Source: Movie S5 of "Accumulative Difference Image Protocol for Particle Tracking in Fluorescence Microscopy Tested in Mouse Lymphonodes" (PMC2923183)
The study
The authors develop a MATLAB method to find and track small fluorescent objects in noisy image series without assuming a type of motion. They test it on nanoparticles in cultured cells and on lymphocytes in mouse lymph nodes.

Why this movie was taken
It is a wide-field view from the nanoparticle test. Living human lung epithelial cells (called A30 in the methods) were incubated with solid lipid nanoparticles made of tripalmitin and carrying a coumarin dye, in medium with 1% serum to limit clumping. There is one greyscale panel with no printed clock, label or scale bar. Brightness is fluorescence, meant to report the coumarin; dye released from particles and cell autofluorescence can also contribute. No separate marker for membrane, nucleus or organelles is described. The field is given as 60 × 60 µm, so one pixel is roughly 0.23 µm. The methods give 0.85 s per frame for these experiments; that all 301 frames here keep this interval is not stated. The microscope was a laser-scanning two-photon setup; the excitation used for this movie is not specified.

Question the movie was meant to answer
Where is the fluorescent signal in and around the cells, and how, if at all, do any distinct fluorescent objects move over time?

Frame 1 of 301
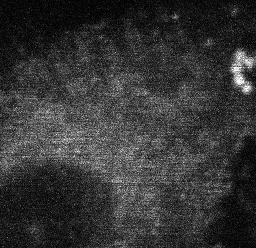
A lung epithelial cell, probably spread thin on its substrate, has been given solid lipid nanoparticles: tripalmitin cores carrying coumarin. In oral epithelial cells, solid lipid particles entered mainly by caveolin-mediated endocytosis and gathered in the endoplasmic reticulum and around lysosomes [PMC9170126]. Dye can also escape: with polymer particles, freed dye spread through the whole cell while bound dye stayed in lysosomes [PMC3188558]. The experiment asks where the fluorescence sits and whether distinct objects drift, jiggle or are carried.

At the start, the cell holds a diffuse, faintly mottled fluorescence throughout its cytoplasm, strongest around a large, smooth-edged dark region. A wider view of what appears to be the same cell shows that region closed and ringed by brighter cytoplasm, so it is almost certainly the nucleus; the faint patch within it could be a nucleolus. Diffuse dye in internal membranes, or autofluorescence, fits better than resolvable particles.

By far the strongest coumarin source is a curved, beaded chain about 10 µm long near the cell's thin outer margin. Its beads, roughly 2 µm across, are probably particle clumps or particle-filled vesicles. At the quoted scale, however, the nucleus would be nearly 40 µm across, implausibly large, so all lengths here may be overestimated two- to three-fold. A few weaker spots lie near the far margin. One frame cannot show whether any of these are inside, attached or free, nor whether they move.

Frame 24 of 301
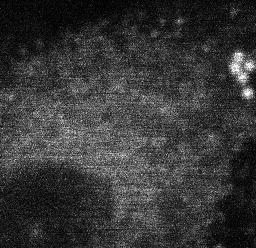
The coumarin-bearing bodies near the cell margin are rearranging independently, so they are not one rigid clump. The chain now resolves into five rounded bodies. The one at its end moves away by about 1 µm, mostly by frame 13, then stays nearly put. Its former neighbour then shifts the other way, closing up with the remaining three. Because the nucleus and cell outline hold still, stage drift cannot explain this.

If frames are 0.85 s apart, the interval lasts about 20 s. A free 2 µm sphere in water would typically wander several micrometres in that time, so these bodies are probably restrained, either inside the cell or tethered to its surface. Large endosomes tugged by motors or jostled by cytoskeleton would fit, but surface-bound aggregates shifting on moving membrane remain possible.

A weak spot near the far margin also steps roughly 1 µm after frame 16 while its close neighbour stays put, hinting at local transport. The diffuse cytoplasmic signal shows no clear change.

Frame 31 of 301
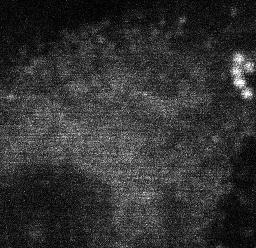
The coumarin-bearing bodies flex as a loosely linked group rather than travelling onward. The body that had closed up with the other three now reverses, moving about 1.3 µm back toward the end body. It holds still until frame 26, slides sideways by frame 29, then advances. Its neighbour follows by about 1 µm, mostly between frames 30 and 31, keeping contact and opening a gap from the body beside them. The other three shift only about 0.2–0.4 µm.

This back-and-forth weakens the case for steady motor-driven transport and favours tethered motion: adhering clumps pivoting on the cell surface, or crowded vesicles nudged inside the cell. At 0.85 s per frame, roughly 0.3 µm/s is within motor speeds, so brief tugs remain possible, but buffeting by thermal forces could do the same.

The weak spot near the far margin creeps another 0.7 µm or so, mainly after frame 27. The nucleus and diffuse cytoplasmic pattern stay put.

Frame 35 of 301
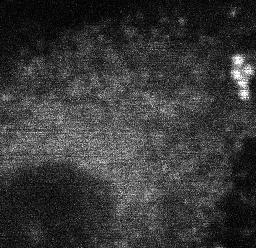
The coumarin-bearing bodies have folded into a tighter group, with neighbours pivoting about one another. The end body moves inward by roughly 0.7 µm, mostly after frame 32. The next body slides about 0.8 µm the opposite way, so that these two close from about 3.2 to 2.4 µm and the curved tail straightens. That second body keeps its spacing of about 2.7 µm from the one above it, as if swinging around a contact. The other three shift together by about 0.5–0.9 µm toward the tail, largely preserving their arrangement.

Opposed movements over about 3 s, assuming 0.85 s per frame, argue against all five being pulled along one track. They fit sticky clumps jostled on the membrane, or vesicles crowded in a confined space; the frames cannot separate these. Five bodies remain distinguishable, so there is no sign of fusion.

The nucleus and diffuse signal hold still, again excluding stage drift; the weaker spots are too faint for reliable tracking here.

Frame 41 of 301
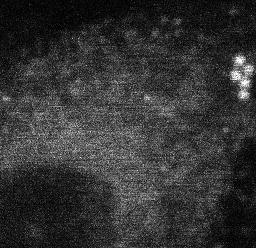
The coumarin-bearing group keeps rearranging slightly without travelling: its five bodies spread a little within the same small territory. The body next to the tail end slips sideways by about 0.5 µm, mostly by frame 38, and its distance from the end body reopens from about 2.4 to 2.8 µm. The others shift only about 0.3 µm, close to their frame-to-frame jitter. Partial reversal of the earlier tightening again favours bodies jostling under confinement or loose adhesion over motor pulling in one direction, and all five remain separate.

Near the far margin, one weak spot shifts about 1 µm toward its neighbour, mostly between frames 39 and 40, while that neighbour barely moves. This local displacement rules out stage drift and suggests an independently mobile vesicle or particle. A brief motor-driven run is possible, but one isolated step could equally be a thermal jump. The nucleus and diffuse cytoplasmic signal show no clear change.

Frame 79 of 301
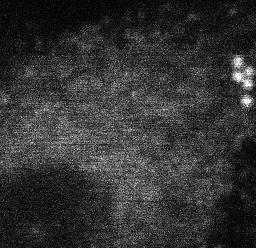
The bodies in the coumarin-bearing group are only loosely held: after a long quiet spell, the end body breaks away from its neighbour. Early on, the two slip about 0.7–1.2 µm in roughly opposite sideways directions by frame 47, then stay about 2.7–3.1 µm apart until frame 76. By frame 79 the end body has moved about 2 µm and the spacing is 4 µm, its widest since frame 41. The other four stay together, so there is no firm glue or shared membrane between the end body and them. About 2 µm in 3.5 s (at 0.85 s per frame), after some 25 s of near-immobility, could be a motor tug, or a thermal excursion after a contact gave way.

Two weak spots give better hints of transport. One, in the cytoplasm between the nucleus and the far margin, drifts about 3 µm in one direction from frame 54, at about 0.15 µm/s, suggesting a vesicle carried along the cytoskeleton. Another, near the far margin, jitters in place until about frame 59, then hops roughly 2.5 µm within two or three frames and creeps about 1 µm more. That burst, near 1 µm/s or faster, is within motor range, but a small particle briefly set free would also cover it. The spots are faint enough to be mismatched. The nucleus and cell outline hold still.

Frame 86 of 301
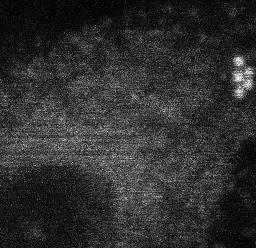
The end body's break from the coumarin-bearing group proves to be a short excursion: it is released, wanders off and is recaptured where it came from. It moves out another 0.6 µm or so at frame 80, to about 4.2 µm from its former neighbour, then turns and comes back by frame 85. It roughly retraces its path and ends within about 1 µm of the place where it had rested for some 25 s before leaving. The other four shift by only about 0.3 µm or less.

The return covers roughly 3.6 µm in about 4 s, at 0.85 s per frame. That is a motor-like speed and probably too far for passive diffusion of a 2 µm body through dense cytoplasm. During the excursion its steps are about as large as those of a free 2 µm sphere in watery medium; while resting, its spread was more than tenfold smaller. A clump that let go and then stuck again would therefore fit without a motor. Return to the same place also suits a flexible tether or a pocket between the neighbouring bodies, and opposing motor pulls are not excluded; steady one-way transport is.

The bodies remain distinguishable, so renewed proximity is not fusion. The nucleus and diffuse signal hold still.

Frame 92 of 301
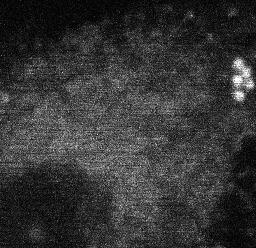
The coumarin-bearing bodies are sliding past one another in two loose rows, so the group again reshapes without dispersing. The three on the cell-interior side each shift about 0.6–0.8 µm toward the nuclear end but not in unison: the one nearest the nucleus leads by frame 88, the middle one follows by frame 90, and the farthest ends last. The outer two do not share this shift; one moves inward by about 0.6 µm from frame 89, closing on the farthest body from about 3.7 to 3 µm. Staggered, partly crossing movements fit sticky clumps jostling on the surface, or crowded vesicles in a flexible cytoskeleton, better than pulling by one motor. All five stay distinguishable.

A faint spot between the group and the far margin seems to drift about 1.5 µm, roughly parallel to that margin and toward the group's side of the cell, at about 0.3 µm/s (at 0.85 s per frame). This could be a motor-carried vesicle, though diffusion of a small one could cover that distance. The nucleus and diffuse signal hold still.

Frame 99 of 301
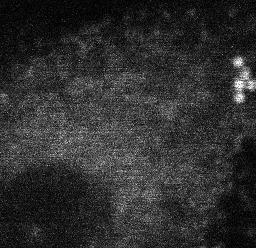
The coumarin-bearing bodies keep trading neighbours within the same small territory. The middle body of the interior row creeps about 1.2 µm toward the nuclear end, at roughly 0.2 µm/s if frames are 0.85 s apart. It moves gradually instead of in one jump, narrowing the gap to the next body from about 3.8 to 3 µm. That body shifts about 0.4 µm the same way, while the one farthest from the nucleus moves back about 0.4 µm, undoing part of its earlier advance. Its neighbour in the outer row follows the middle body by about 0.6 µm.

The group therefore stretches at one end and tightens at the other, and all five stay distinct. A shared push or a single motor-pulled cargo does not explain opposed movements. Sliding, weakly adhesive clumps or crowded vesicles still fit, and slow drift at this speed could be either cytoskeletal or thermal. The outermost body lies too near the field edge to judge.

The nucleus and diffuse signal hold still.

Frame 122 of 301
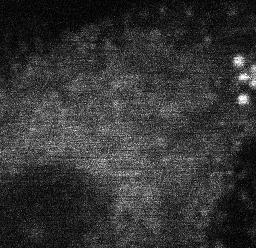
The coumarin-bearing bodies are exchanging places, and the group's inner row breaks open. The middle body of that row slips out from between its neighbours and moves about 3.5 µm away from the cell interior, some 2 µm of it between frames 103 and 107; then it creeps. Two others move at the same moment. The outermost body gives way, travelling about 4 µm overall toward the group's far-margin end, partly outside the field. An outer-row body slides about 1 µm inward and takes over the middle place. The body nearest the nucleus stays put until frame 118, then slides about 1 µm outward, yet remains some 5 µm from the others. The body farthest from the nucleus hardly moves.

Such a three-way swap means that these bodies are unlikely to share a membrane or be firmly glued. The simultaneous steps look like bodies pushing through a crowd, with one yielding space to the next. At about 0.6 µm/s (0.85 s per frame) a motor tug is possible, but fast-then-slow sliding also suits weakly adhering clumps moving thermally on the surface.

A faint spot between the group and the far margin creeps about 2 µm inward by frame 111, then stalls, suggesting an intermittently moving vesicle. The nucleus holds still.

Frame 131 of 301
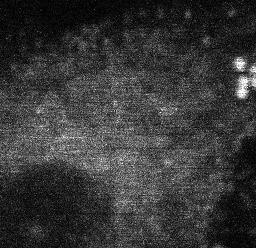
The coumarin-bearing group re-forms: the body nearest the nucleus comes back toward the others. It slides about 1.3 µm toward them by frame 125 (about 0.5 µm/s at 0.85 s per frame), then stops by frame 127. Its nearest companion waits until after frame 125, then moves about 0.7–1 µm to meet it, so their spacing falls from about 5.2 to 3 µm by frame 127 and then changes little. The body farthest from the nucleus creeps about 0.7 µm the same way as that companion.

Because the companion moves toward the newcomer, it was not simply pushed; one shared one-way pull does not fit either. Loosely adhering clumps drifting thermally into contact could do this, as could crowded vesicles or opposing motors.

At frame 131 the two signals overlap, but two centres remain, so contact or blur is likelier than fusion. The nucleus and diffuse cytoplasmic signal show no clear change.

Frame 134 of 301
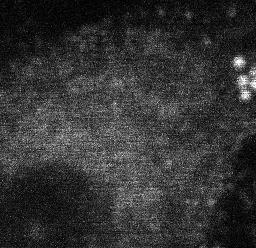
The contact made just before was brief: the body nearest the nucleus is already separating from its companion. Their overlapping signals become two distinct bodies, and the spacing rises by about 0.7 µm, with a partial closing on the way. This strengthens the case for touching or optical overlap over fusion. The nuclear-side body does most of the moving, slipping about 0.9 µm toward the cell exterior, while its companion shifts only about 0.3 µm.

The body farthest from the nucleus moves about 0.5 µm the other way, as the two outer bodies appear to slide 0.6–0.8 µm toward the nuclear end, although the field edge cuts them off. Over about 2.5 s, if frames are 0.85 s apart, such small, opposed steps need no motor: weakly adhering clumps or loosely crowded vesicles jostled thermally would suffice, though brief cytoskeletal tugs remain possible. The nucleus holds still, and the weak spots are too faint to follow over so few frames.

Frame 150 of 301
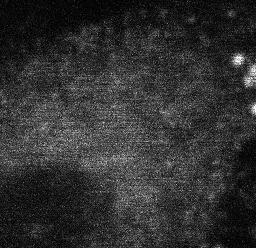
The coumarin-bearing group loses a member: the body nearest the nucleus, already separating, drifts away from the others by about 4 µm. It first slides toward the cell exterior, pauses around frames 142–145, then goes on away from the group until the field edge cuts it. Its companion shifts about 1.3 µm outward, mostly by frame 139, then stops, so their spacing grows from about 3.7 to at least 6.6 µm, the widest yet. The body farthest from the nucleus moves only about 0.6 µm.

At about 0.3 µm/s (0.85 s per frame), a slow motor-driven run is possible, but a 2 µm sphere loose in watery medium could diffuse this far in 14 s. Lasting confinement to one small territory fits this body poorly; a weakly adhering surface clump fits better.

Only one outer body remains distinct, overlapping the companion; the other lies mostly beyond the field edge, where some of its signal still shows, so this is not evidence of fusion. A weak far-margin spot wanders 1–2 µm back and forth, while the nucleus holds still.

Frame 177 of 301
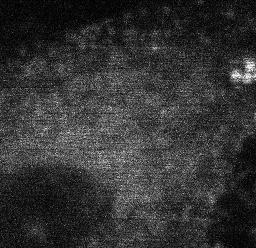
The coumarin-bearing group tightens again as the body farthest from the nucleus joins its companions. It moves about 3.7 µm toward the nuclear end, mostly between frames 155 and 163, then slows and stays put from about frame 168. The companion and an outer body shift only later, by about 1 µm each, so the distance from the newcomer to the companion falls from about 5.5 to 2.7 µm.

The fast phase, near 0.4 µm/s at 0.85 s per frame, suits either a motor tug or free thermal wandering. The nearly motionless pause afterward does not suit a free 2 µm sphere, and it begins before the closest approach, so contact with neighbours alone did not stop it. Intermittent sticking to the cell surface, or caging in the cytoskeleton, would explain both phases.

Three centres remain distinct, with more signal at the field edge, so fusion is not shown. The nuclear-side body has left view by frame 155. One weak far-margin spot, in place until about frame 155, then seems to wander 3–4 µm outward and to reach the field edge by about frame 168, though it is faint enough to be mismatched. The nucleus holds still.

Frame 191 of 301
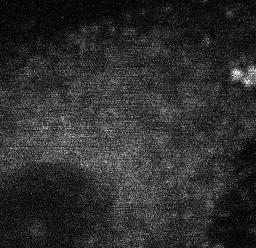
The coumarin-bearing bodies behave as separately held objects: the recent newcomer stays parked while its two visible companions swing past it. The newcomer remains within about 0.4 µm for some 12 s, at 0.85 s per frame, when a free 2 µm sphere in water would typically wander about 3 µm. Its companion creeps about 1 µm toward the nuclear end, widening their spacing from about 2.7 to 3.3 µm. The outer body first closes in by about 0.6 µm by frame 182, then shifts roughly 1 µm outward and toward the nuclear end after frame 189, overlapping the companion at the field edge.

The newcomer's immobility beside moving neighbours suggests a local hold, such as adhesion to the membrane or cytoskeletal caging. The outer body's late step needs no motor, and its identity is uncertain at the edge; overlap is not evidence of fusion.

A weak far-margin spot also stays within about 0.5–0.7 µm, fitting a docked vesicle or adhered particle.

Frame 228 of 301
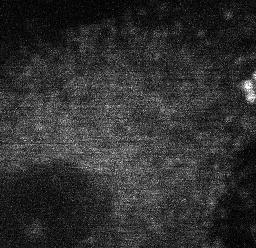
The hold on the parked coumarin-bearing body lets go, and it then moves off with its companion as a loose pair. The parked body stays within about 0.7 µm until frame 216, another 21 s at 0.85 s per frame, while the companion swings past it and their spacing varies between about 2.8 and 3.8 µm. By frame 222 both have moved about 2 µm toward the group's nuclear end, and by frame 228 each has gone roughly 1.2 µm farther, the parked body turning outward.

Their shared displacement contrasts with the earlier opposed movements, so they may now adhere to each other or ride the same patch of membrane or cytoskeleton. The spacing stays near 2.8 µm as the pair rotates. About 0.4 µm/s would suit a motor tug, but a 2 µm clump freed from a sticky surface could also wander this far thermally. The pair stays resolved, so there is no sign of fusion.

The nucleus and the weak far-margin spot hold still, excluding stage drift.

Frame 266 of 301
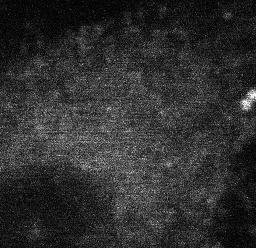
The two coumarin-bearing bodies now behave as a bound doublet: they shift and swing together while staying about 2.6–3.3 µm apart, close to contact, for some 32 s at 0.85 s per frame. Their earlier partner exchanges suggested only weak adhesion, so this contact is probably sticky, or both share a holding structure. The third body has left the field by frame 234.

The pair's midpoint wanders back and forth by about 1–2 µm, ending roughly 2 µm toward the nuclear end. From frame 236 to 259 its axis swings only about 15° either way, whereas two joined 2 µm spheres free in water would typically turn some 80° in those 20 s, so something resists their rotation. Between frames 260 and 266 the axis then turns by 30–40° as the outer body moves around its nearly still partner, a step that heat could supply once a contact gives way. A clump pinned at the cell surface by more than one contact fits; a pair caged in soft cytoplasm is not excluded.

A weak spot nearby stays within about 0.8 µm, as if docked, and the nucleus holds still.

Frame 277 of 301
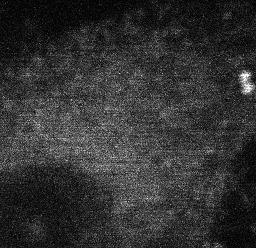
The coumarin-bearing doublet is now travelling as a unit, about 4 µm away from the nearby dark gap, so whatever pinned it has loosened. Its bodies stay about 2.6–3.4 µm apart, strengthening the case for a real bond or shared structure. The pair averages 0.4 µm/s at 0.85 s per frame but goes in stages: it starts after frame 267, stalls around frames 272–274, then makes its quickest advance, about 2 µm in 2.5 s. Its axis turns by roughly 45° or more, about half of this between frames 268 and 270.

Travel at this speed is within motor range, or could be slow flow of the medium. However, two joined 2 µm spheres free in water would typically wander about 3 µm and turn 50–60° in this time, so heat alone could still account for this stretch by itself. The stall suggests brief re-sticking, and a transiently adhering clump outside the cell fits better than dense-cytoplasm caging. The nucleus and weak far-margin spot hold still, excluding stage drift.

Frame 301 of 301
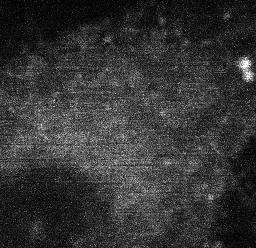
The coumarin-bearing doublet continues the same way, away from the dark gap, but then appears to catch again. Its midpoint advances about 2.8 µm by frame 293, roughly 0.2 µm/s at 0.85 s per frame and half its earlier pace, then stays within about 0.3–0.5 µm to the end. During that halt the pair swings about 15–20° and back, with its bodies still about 3 µm apart, so the bond holds while the doublet pivots.

A free doublet would typically wander about 2 µm during the halt, so renewed adhesion or a local obstacle is likely. The travel before it was strikingly straight: about 7 µm since frame 266, with only about 1 µm of sideways spread, and about 0.5 µm since frame 277. Heat moving a free doublet would spread it sideways as readily as forward, so free diffusion alone does not fit. A motor pull, a slow flow, or heat-driven sliding along a membrane edge or filament would; the frames cannot choose among them.

Across the movie, stop-and-go motion and partner exchange favour sticky clumps at the cell surface, but without a membrane marker uptake stays unproven. The nucleus and the weak far-margin spot hold still, and the diffuse signal shows no clear change.

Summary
Coumarin-loaded tripalmitin particles can adhere to epithelial cells, enter by endocytosis or release dye into membranes. Here a lung epithelial cell keeps a diffuse cytoplasmic signal around its nucleus, while roughly 2 µm coumarin-bearing bodies near its outer margin move separately. Times assume 0.85 s per frame. Lengths use the quoted 60 µm field, which would make the nucleus nearly 40 µm across, so they may be two- to three-fold too large.

Five bodies begin as a curved chain, loosen, and exchange neighbours. One makes an excursion and returns to its resting place at about 64–71 s (frames 76–85). The group's inner row opens in a three-way swap at about 87–90 s (frames 103–107), and another body drifts away by about 127 s (frame 150). A newcomer joins its companions, stays parked until about 183 s (frame 216), then moves off with one of them. From about 193 s (frame 228) these two stay about 2.6–3.3 µm apart as a doublet, which travels about 7 µm almost straight from frame 266, then halts near 248 s (frame 293).

Stop-and-go motion probably reflects weak, intermittent adhesion of particle clumps. Between bursts the bodies spread at least tenfold less than free 2 µm spheres would, so they are held most of the time. Heat could drive the jostling, but the doublet's straight run needs a pull, a flow or a guiding edge. Crowded vesicles with occasional motor pulls remain possible.

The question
The movie answers this partly. It clearly shows a diffuse signal through the cytoplasm, weak in the nucleus, and much stronger discrete bodies near the cell margin (frames 1, 79, 122, 191 and 301). It also shows that these bodies move independently: they regroup (79), exchange places (103–107), park (168–216), and finally pair and travel (228–293). The nucleus stays still, so stage drift cannot explain this. Weak spots near the far margin also creep or hop, but are too faint for secure tracks.

The movie does not show whether the bodies are inside, on or above the cell, whether motors move them, or whether the diffuse signal is released dye or autofluorescence. Dye freed from other particles does spread through whole cells [PMC3188558], so diffuse signal is not evidence of uptake. The wide-field companion, Movie S4, appears to show the same cell with a larger cluster that continues beyond this field, so unseen neighbours may push or hold the five followed here. It also shows similar bodies in the dim gaps between cells, so such bodies need not be inside thick cytoplasm.

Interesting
First, loose partners become a lasting doublet after frame 228, which later runs almost straight. Lipid surfaces or adsorbed serum proteins may gradually bind, or both bodies may share a vesicle or cytoskeletal track. I am sure of the pairing and the straightness, unsure of the cause. Membrane labelling with z-stacks, varying serum, and nocodazole would test it.

Second, bodies alternate between mobility and halts of tens of seconds, as in the one parked from about frame 168 to 216. In the excursion of frames 76–85 a body switched from near-immobile to as mobile as a free sphere of its apparent size. Reversible receptor or membrane adhesion is plausible; the switching is clear, the mechanism is not. Tracking on cell-free glass, and after actin inhibition, would separate adhesion from cytoskeletal holding.

Third, a faint patch persists in the same place within the nucleus (frames 1, 79, 122, 191 and 301), and Movie S4 shows a patch at the matching place near its centre. A nucleolus or a nuclear fold is likely, cytoplasm above or below possible. Its persistence is real; its identity is a guess. A nuclear stain, z-stacks and particle-free cells would decide, and would show whether coumarin contributes.

